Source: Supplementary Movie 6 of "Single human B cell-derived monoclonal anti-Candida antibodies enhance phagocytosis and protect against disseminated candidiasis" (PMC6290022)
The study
The authors make human monoclonal antibodies against the fungus Candida albicans from single B cells of people who had recovered from Candida infection. They test what the antibodies bind and whether coating the fungus with them alters how macrophages deal with it.

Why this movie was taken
It is the saline (no antibody) control for an assay with filamentous fungal cells; a companion movie uses cells pre-incubated with AB120, an antibody against the cell wall protein Hyr1. Live wild-type C. albicans were stained with FITC (green), then incubated at 37 °C for 45 min before being added to J774.1 mouse macrophages, about 3 fungal cells per macrophage. Growth after staining need not be green. Macrophages carry LysoTracker Red, a dye for acidic compartments (magenta). Colour is overlaid on a grey transmitted-light view. Single panel, spinning disk confocal, 37 °C, one image per minute, first 60 min of the interaction, clock at top right. Scale bar 10 µm.

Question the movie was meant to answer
Without antibody, how do macrophages and filamentous C. albicans cells interact over the hour, and does any uptake occur, and when?

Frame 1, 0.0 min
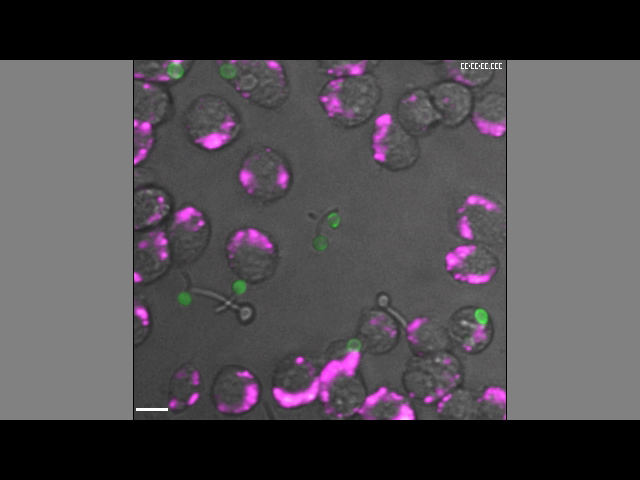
Two cell types meet here. Candida albicans switches from budding yeast to filament growth at 37 °C: the mother cell keeps its FITC-stained wall, while wall laid down afterwards at the tip of the germ tube is mostly unstained. J774.1 macrophages, known from other work to bind wall mannans and β-glucan through receptors such as the mannose receptor and dectin-1, wrap prey in actin-driven membrane and deliver it to acidic compartments, which LysoTracker reports. Without antibody, Fc receptors have no anti-Hyr1 coat to engage, so the test is how far direct recognition gets against prey that keeps lengthening.

Germination is already under way, with FITC-positive mothers carrying dim tubes, some about as long as a macrophage is wide. The macrophages are mostly rounded, their acidic compartments often gathered on one side. One pair of fungal cells lies free in the central gap, a group lies beside a macrophage on the left, and a filament with little FITC on its mother reaches two macrophages. One macrophage at lower right appears to hold a brightly stained mother and a refractile filament within its outline, so uptake probably began before filming, though a single view cannot exclude a cell lying on top. No acidic ring surrounds that mother.

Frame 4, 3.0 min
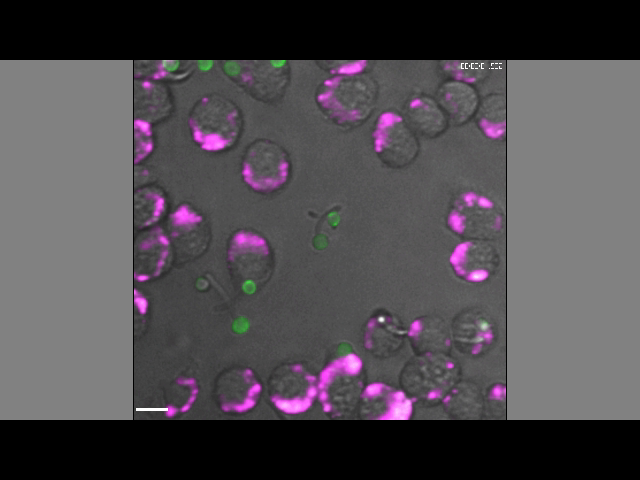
A macrophage has caught prey without antibody but not yet taken it in: the mother cell of the filament spanning two macrophages lay beyond its upper edge at first, and by 2 to 3 min it overlaps the cell's edge. It is out of focus there, so it probably rides on the surface or in an open cup. Small acidic compartments appear beside it at 2 min, fitting lysosomes moving toward the contact, though no closed ring shows. The filament still reaches the neighbouring macrophage, whose acidic compartments stay gathered at that contact, so two phagocytes probably hold one hypha.

The left-hand fungal group shifts as a unit, and one mother comes to lie at the lower margin of the macrophage above, whose acidic compartments remain at the opposite pole: contact, not proven uptake. The free pair barely changes.

The mother in the lower-right macrophage loses FITC signal, from defocus or acid quenching. A left-group mother gained FITC apparently by coming into focus, so the spanning filament's "unstained" mother may simply be out of plane.

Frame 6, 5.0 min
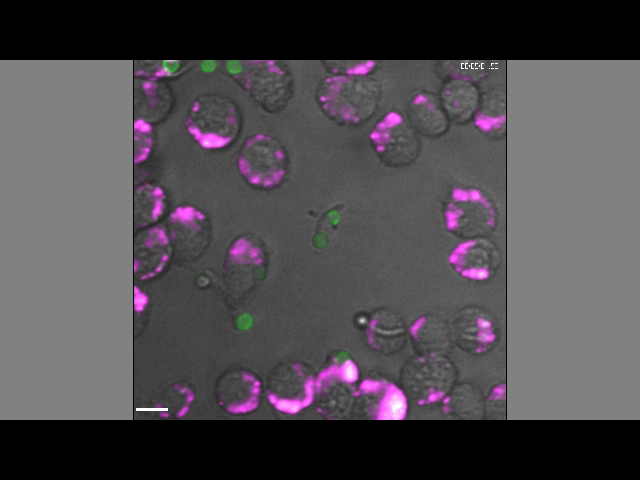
The macrophage by the left-hand fungal group is probably engulfing one mother. The macrophage stretches into a taper along the filaments, and between 4 and 5 min the bright mother at its lower margin is replaced by a dim FITC patch on its flank, inside the outline. If this is the same cell, actin-driven membrane probably drew it in within about a minute. It may also have slid out of focus over the surface, and one minute is short for acid to quench FITC. Acidic compartments spread but do not ring it; two mothers remain outside.

The spanning filament's mother is clear of its macrophage's edge again, with the filament still across the cell and withdrawn from the neighbour, which fits a grip on the hypha rather than a closing cup.

In the lower-right macrophage, LysoTracker now overlaps the FITC-dimmed mother's position, strengthening phagosome acidification. A membrane contour also rises around a mother on a bottom macrophage, next to its acidic compartments, suggesting a cup. The untouched pair is unchanged.

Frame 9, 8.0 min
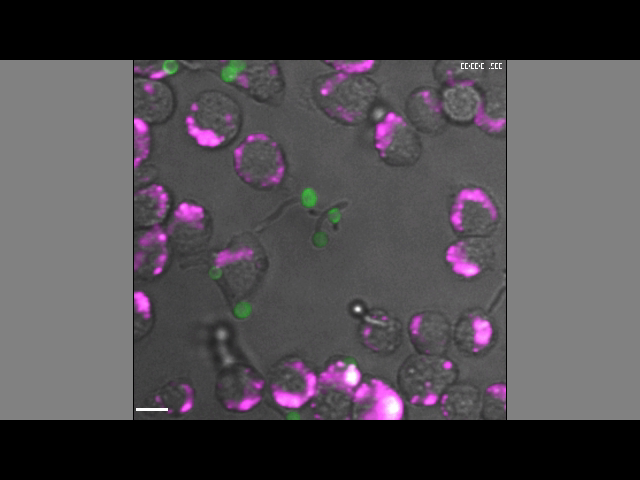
The macrophage on the left is gathering its prey: it draws the two outside mothers in against its body. One mother comes from the end of the taper and is pressed to the tip by 6 min, and the other reaches the flank by 8 min. Both keep clear FITC rims, so this is tethering and pulling along hyphae, probably by actin-driven retraction, not yet completed uptake. The mother I took for engulfed shows no FITC from 6 min, yet a round body of the same size stays on that flank at 7 to 8 min, with a LysoTracker speck beside it. It has therefore left the FITC focal plane rather than left the cell, and enclosure stays possible but unproven.

Candida cells are still settling, so encounters start at different times. One lands by 7 min with its hypha reaching this same macrophage while its mother stays free.

The spanning filament's mother remains outside its macrophage, with no sign of closure. In the lower-right macrophage, acidic compartments condense into one mass over the place where the mother lay as the filament becomes harder to see, which fits phagosome fusion with lysosomes but could also be cell rotation. The free pair remains untouched.

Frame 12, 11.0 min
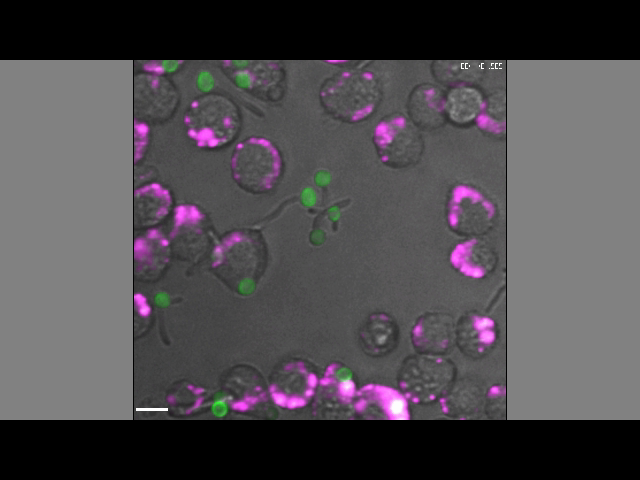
Three macrophages are now internalising prey without antibody. In the left-hand one, the tethered mother moves from outside the taper into the rounded tip between 8 and 10 min and lies within the outline by 11 min while the taper shortens, as expected if an actin-driven cup closes and pulls inward. Its acidic compartments stay at the far pole, so this looks like a young phagosome. The mother's FITC vanishes at 10 min and returns at 11 min, so brief FITC losses here cannot be read as acid quenching. The flank mother is probably inside too: a faint FITC patch overlaps LysoTracker signal.

In an upper macrophage that already held fungal bodies, another FITC-bright mother slides along the margin from 7 min and moves into the outline by 11 min, against gathered acidic compartments.

The spanning filament's macrophage appears to take its prey in at last. The mother moves over the cell edge by 9 to 10 min, and by 11 min only a refractile body remains inside a rounded outline, without an acidic ring; the filament tilting upright on top is still possible.

More Candida land, one beside the untouched free pair.

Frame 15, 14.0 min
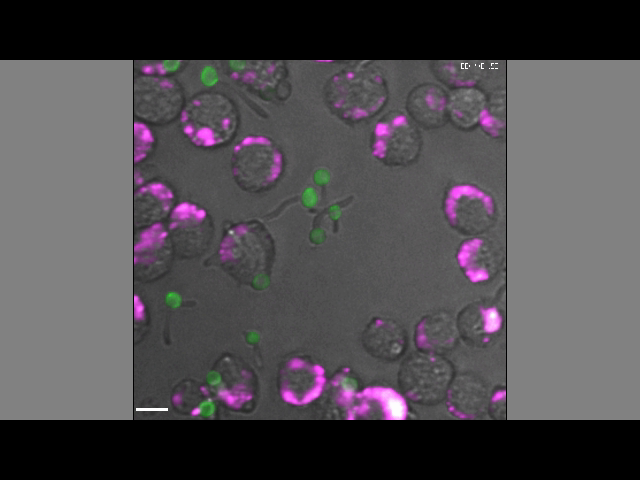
The upper macrophage gives the clearest uptake so far. Its new mother, well inside by 12 min and overlapped by LysoTracker, travels across the cell to the far pole by 15 min, roughly 10 µm in three to four minutes. Its FITC fades from 13 min while the round outline persists, so acid quenching or loss of focus could both contribute. In the left-hand macrophage, the former flank mother now shows as a refractile body inside, pressed against acidic compartments; the tip mother dims far from any, so focus is the likelier cause there.

Two macrophages at the lower left compete for one fungal pair. From 12 min a second mother appears against the flank of the larger one, which stretches alongside it, while acidic compartments of both cells border the contact, fitting lysosomes sent to open or half-closed cups. The bottom macrophage draws its mother deeper beside LysoTracker signal.

In the spanning filament's macrophage, the refractile body becomes a ring about 3 µm across, wider than a hypha, and slides to the edge: probably the mother, now held at one pole with no LysoTracker around it.

In the untouched group, the longest tip appears about 1 µm further on, so growth continues.

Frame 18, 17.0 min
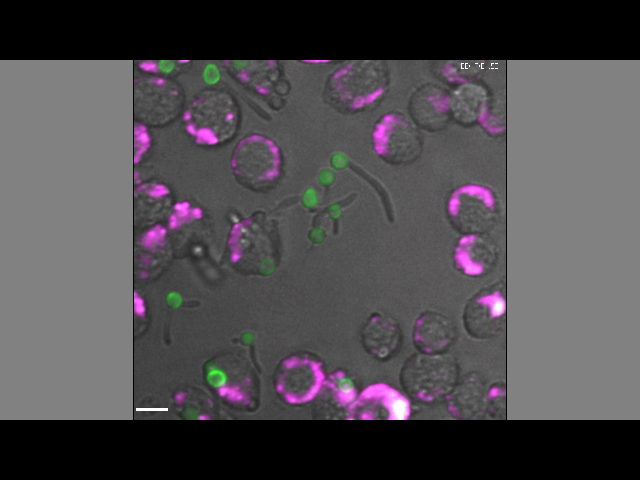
The contest at the lower left resolves into a division of prey. Another FITC-bright mother joins the larger macrophage by 15 min, and by 17 min it lies well inside that cell's outline, while the smaller macrophage moves away with the lower mother beside it. The larger cell has probably closed actin-driven membrane over its prey; LysoTracker lies next to the mother without ringing it, so phagosome fusion with lysosomes is unproven. A second, still-free fungal cell now rests its hypha along this macrophage's other flank.

The left-hand macrophage retracts its taper and rounds up, carrying the mother at its tip inward between 16 and 17 min. Its acidic compartments remain across the cell, so internalisation still runs ahead of acidification.

The bottom macrophage's mother regains FITC, so its earlier paling was not sustained acid quenching.

A hypha about 20 µm long lands at 16 min near the free group, and a defocused one arrives beside the left-hand macrophage: settling, not sudden growth.

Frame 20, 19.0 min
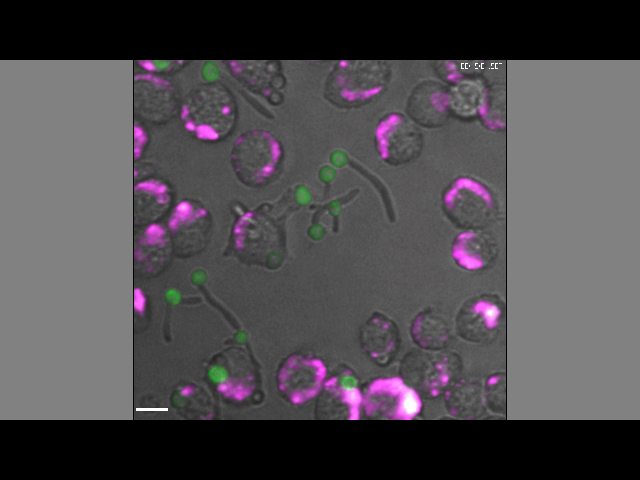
The left-hand macrophage, with one mother already tucked in at its lower margin, now turns to the long hypha gripped on its opposite side. Its membrane extends along that hypha as a broad sleeve, and the free mother comes roughly 2 µm closer while its neighbours barely move. Actin-driven cup advance and retraction probably work together here, but the mother is still outside, so this is partial wrapping of prey too long to enclose in one step. The first mother's FITC pales at 18 to 19 min without any LysoTracker around it, so focus remains as likely as quenching.

In the larger lower-left macrophage, the mother I thought enclosed now sits at the cell margin, so cup closure there is less certain than I suggested. Its bright rim turns into a dimmer disc, fitting a focus shift. The bottom macrophage's mother keeps its FITC beside acidic compartments, still without a ring.

The defocused filament has settled, its tip beside another Candida mother and its own mother free. Acidic vesicles appear inside a large lower-right macrophage, but no visible prey explains them.

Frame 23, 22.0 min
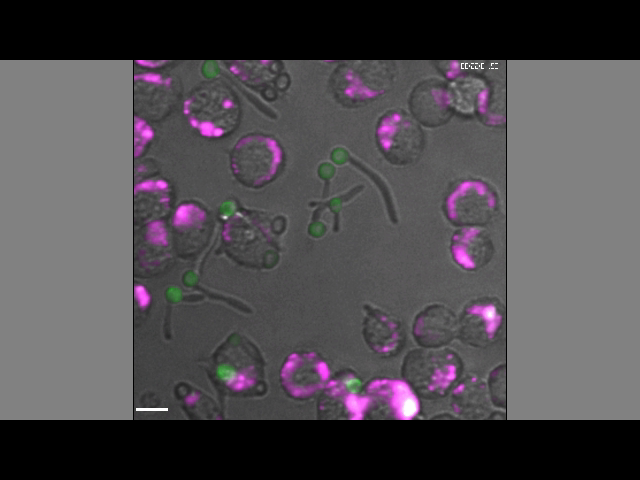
The larger lower-left macrophage is now taking in a second Candida cell, the one whose hypha rested along its flank. It extends a taper up to that mother at 20 min, and by 21 to 22 min the mother lies inside a rounding apex with paler FITC, which fits actin-driven advance and closure in two to three minutes. The neighbouring hypha loses contact and stays free. The first mother borders LysoTracker without a ring, so phagosome fusion is unproven.

The spanning filament's macrophage had been drawn out with the mother at one pole. At 21 min a stiff process about 4 µm long and as wide as a hypha emerges at the opposite pole. The far end of the swallowed filament is probably breaking out as it lengthens inside the cell, or as membrane slips back along it; in other work J774.1 phagosomes let hyphae grow as fast as outside (PMC4324242).

The left-hand macrophage shortens its sleeve, drawing the body at its end closer. That body has no FITC from 20 min although its outline remains, so lifting out of the thin confocal section is likelier than quenching. By 21 min another FITC-positive mother with a long hypha has settled on its opposite flank.

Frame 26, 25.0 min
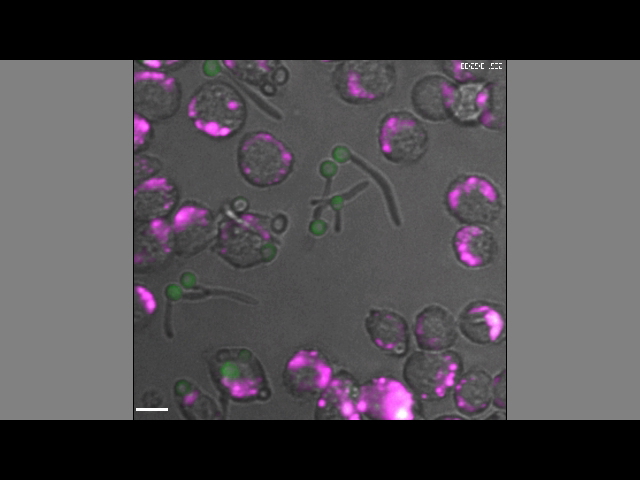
The left-hand macrophage is drawing in the newcomer on its upper flank along the hypha. Between 22 and 25 min that mother travels about 4 µm across the macrophage's upper edge while staying outside, and a refractile rod reaches into the cell outline with LysoTracker-positive compartments collecting alongside by 25 min. This fits lysosomes moving toward a cup that is still open, though the rod may lie on top. The neighbouring macrophage stretches into contact along the long hypha between them, so both probably grip it.

The larger lower-left macrophage consolidates its two captures: its apex broadens around the second mother, and the first moves deeper beside acidic compartments, still without a ring.

The smaller macrophage's unstained end body shows FITC at 25 min, confirming that mothers can look unstained when out of plane; the newcomer's fading is therefore not evidence of quenching. In the lower-right macrophage, the filament reappears inside the outline beside an acidic crescent, strengthening early uptake. The free group remains untouched.

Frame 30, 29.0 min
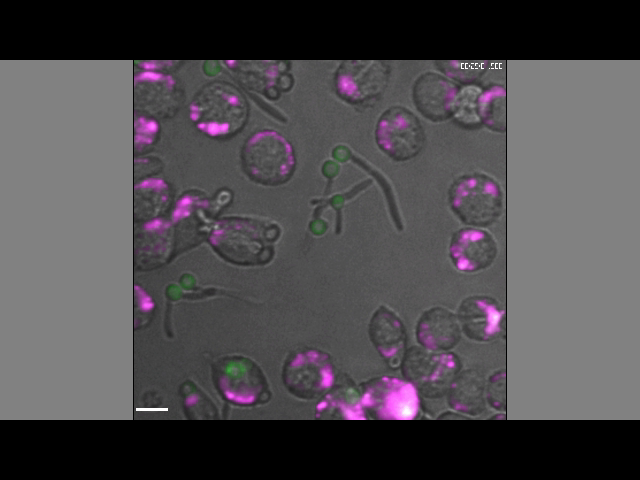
The left-hand macrophage loses its hold on the newcomer. By 27 min the rod lies at the junction between the two macrophages, and by 29 min the mother has shifted toward the neighbour, which is stretched taut with its acidic compartments facing the hypha. My reading that the first macrophage was drawing it in was therefore premature; it was probably a cup that never closed. That macrophage elongates along a refractile rod within its outline, perhaps a captured hypha too stiff to bend.

In the spanning filament's macrophage, the ring at the lower pole shows FITC at 27 min, so it is the filament's mother, held since about 11 min. Acidic compartments gather against it by 28 to 29 min without ringing it, and membrane has covered the far tip again.

The larger lower-left macrophage rounds up with both FITC-positive mothers visible together by 27 min, so both are likely engulfed, facing an acidic crescent. In its smaller neighbour, LysoTracker also sits beside the mother at the pole.

In the free group the mothers stay put while the longest tip advances almost 2 µm in 4 min, firmer evidence that uncaptured hyphae keep growing.

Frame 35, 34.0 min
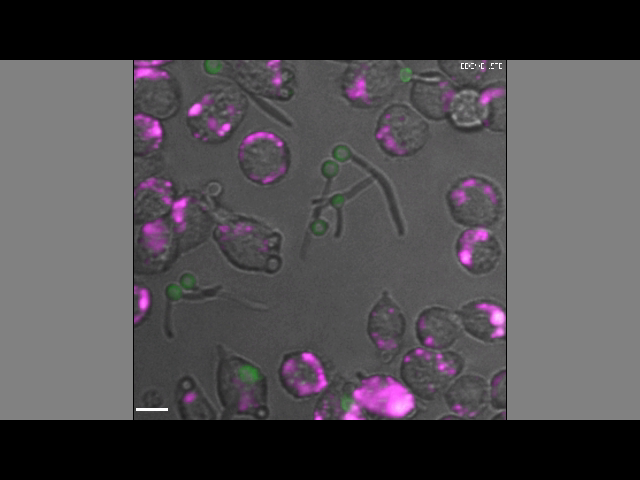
The macrophage that took in the spanning filament is stretched over prey longer than itself. At 30 min its stiff process, 4 to 5 µm long, projects a second time from the pole opposite the mother. By 34 min the membrane has risen into a tapered collar and less projects. This is probably membrane sleeving the far end of the same hypha, since the process is as wide as a free hypha and lies in line with the mother. Its acidic compartments disperse rather than surround the prey. Their absence does not exclude enclosure: in other work, J774.1 phagosomes holding live filamentous C. albicans stained only weakly with LysoTracker (PMC4324242).

The left-hand macrophage's neighbour loses its taut tail between 33 and 34 min, while the newcomer's mother stays outside: capture without completed uptake. The left-hand macrophage shows LysoTracker beside one terminal body, a first hint of lysosome delivery there.

The larger lower-left macrophage keeps its FITC signal inside but re-elongates as its acidic crescent breaks up.

Another Candida lands by 33 min, its hypha touching a macrophage. The longest free hypha extends about another 1.6 µm, still unattended.

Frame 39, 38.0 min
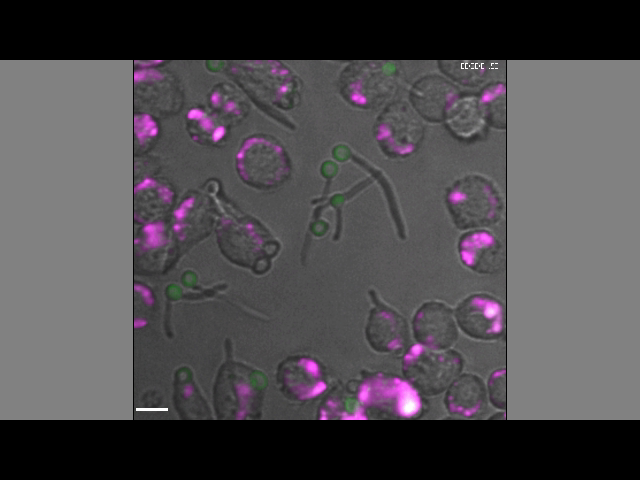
Macrophages holding long hyphae are losing ground as well as gaining it. The collar on the spanning filament's macrophage holds until 37 min, then collapses within a minute: the cell shortens and about 5 µm of stiff process projects for a third time, probably because the membrane sleeve slipped or retracted. The filament's mother at the other pole now presses against a neighbour, whose acidic compartments gather facing it from 36 min, so a second phagocyte may be engaging.

The larger lower-left macrophage also exposes a process by 38 min while its FITC-positive mother shifts to the cell margin, so my earlier reading that both its mothers were engulfed is less secure.

The recently landed Candida near the upper right moves about 5 µm and its mother now overlaps a macrophage, with acidic compartments at the opposite pole: new capture, uptake unproven.

One upper-left macrophage without visible prey pinches into two lobes, each with acidic compartments, probably cytokinesis. The longest free hypha gains about another 1.4 µm.

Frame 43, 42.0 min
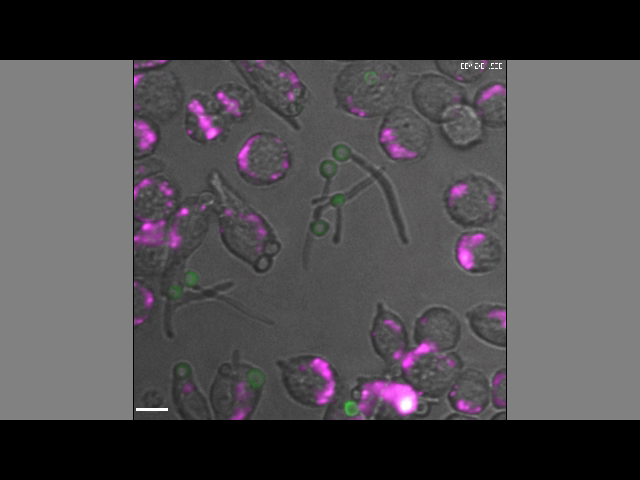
The macrophage near the upper right probably takes in its prey without antibody. The mother that overlapped its edge at 38 min moves inward from 40 min and lies well inside the enlarged outline by 42 min, with paler FITC. The acidic compartments stay at the opposite pole, so if actin-driven membrane has closed, the phagosome has not visibly fused with lysosomes. Spreading beneath the mother could look similar, and FITC pales even in untouched mothers by now.

In the spanning filament's macrophage, the hypha slides about 4 µm toward the neighbour, its projecting tip and the mother at the far pole moving together as one stiff rod. That supports a single hypha running through the cell. Less projects as membrane tapers around it again, and acidic compartments of both macrophages border the mother, so the two cells probably share it.

On the left, a macrophage sends a tail down to a previously unattended fungal group, touching one mother by 42 min. In the central free group, several tips advance about 1.5 µm while their mothers stay put, so growth still outpaces capture there.

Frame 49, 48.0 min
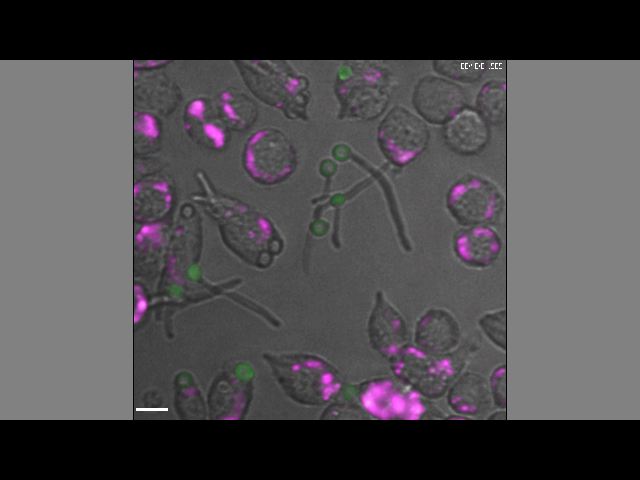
Captured hyphae project from their captors again, and free ones reach new macrophages by growth. The left-hand macrophage had membrane tapered over its far end; from 44 min it exposes stiff rods there, one almost 10 µm long by 48 min, while two bodies stay at the opposite pole. Its membrane sleeve probably retracted along prey too long to close over, or the hypha outgrew it, so the phagosome is likely open. The spanning filament's tip likewise projects over 5 µm at 46 to 47 min and is covered by 48 min.

The central free group is contacted for the first time: a lengthening tip meets the macrophage above it at about 46 min, and the cell puts out fine protrusions and bulges toward it, with acidic compartments facing the contact. The longest hypha adds about 2 µm.

On the left, the macrophage that touched the fungal group now spreads over one mother and beside another, without an acidic ring.

The upper-right mother I called probably internalised lost FITC from 44 min, and an FITC-positive mother now lies at the cell margin; if it is the same one, that uptake is doubtful.

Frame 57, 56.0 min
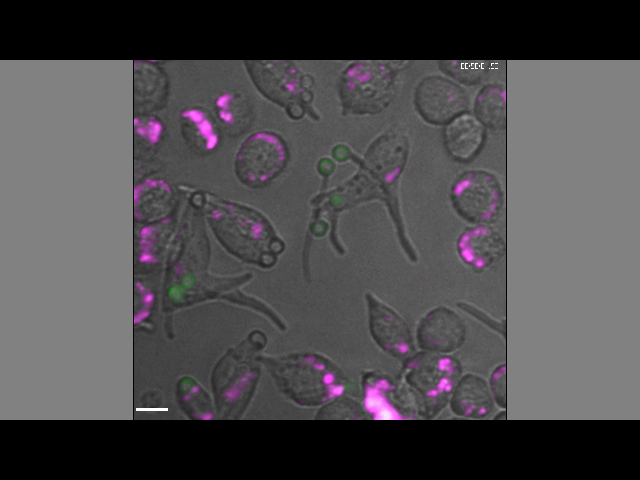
The central Candida group, untouched until late, is now being gripped without antibody. After contact, the macrophage above flows down the hyphae from about 52 min, and by 56 min it spreads a thin web between two filaments, reaching over one FITC-positive mother while the others stay outside. This looks like actin-driven spreading along a branched target too large to enclose, as in frustrated phagocytosis. Acidic compartments stay in the cell body. The grip does not slow the prey: the longest tip advances about 3.6 µm in 8 min, at least its earlier rate.

On the left, the macrophage covering the other group likewise webs across its hyphae, and two mothers come closer together beneath it.

Holding remains reversible. The spanning filament's macrophage rounds up at 51 min, baring about 7 µm of hypha, then re-forms its sleeve by 55 to 56 min. The lower-right macrophage, which held a filament at the start and kept a large acidic mass until near 40 min, now lies at the right edge and exposes a long rod from 53 min. The larger lower-left macrophage elongates, and an end body without visible FITC projects beyond it, further weakening my claim of full engulfment.

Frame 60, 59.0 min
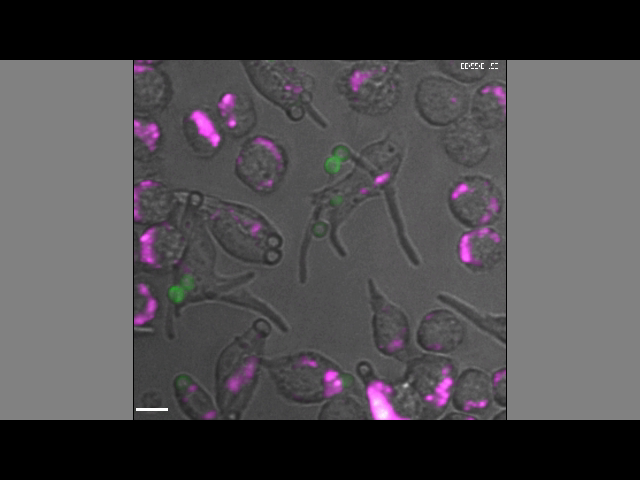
At the end of the hour the macrophages still seize Candida without antibody, but their hold on long hyphae keeps cycling. In the spanning filament's macrophage the collar collapses by 57 min, baring about 7 µm of hypha, then tapers back up by 59 min. Such rapid reversals fit an open sleeve that repeatedly slips and re-advances along a hypha that is longer at each exposure.

The macrophage on the central group moves more of itself into the web: its cell body narrows while acidic compartments shift to where the filaments cross, and one appears within the web by 59 min. Lysosomes are probably moving toward prey still unenclosed. Two outside mothers come together in the last minute, suggesting a pull on their hyphae, yet the longest tip gains about 1.4 µm more.

At the right edge, the rod from the original lower-right macrophage advances about 2 µm per minute, several times faster than growth here, so the macrophage is probably retracting or shifting it. An end body emerges on a stalk from the most LysoTracker-rich macrophage.

Overall, capture and some probable uptake occur from the first minutes, but a closed acidic ring around prey was never clear.

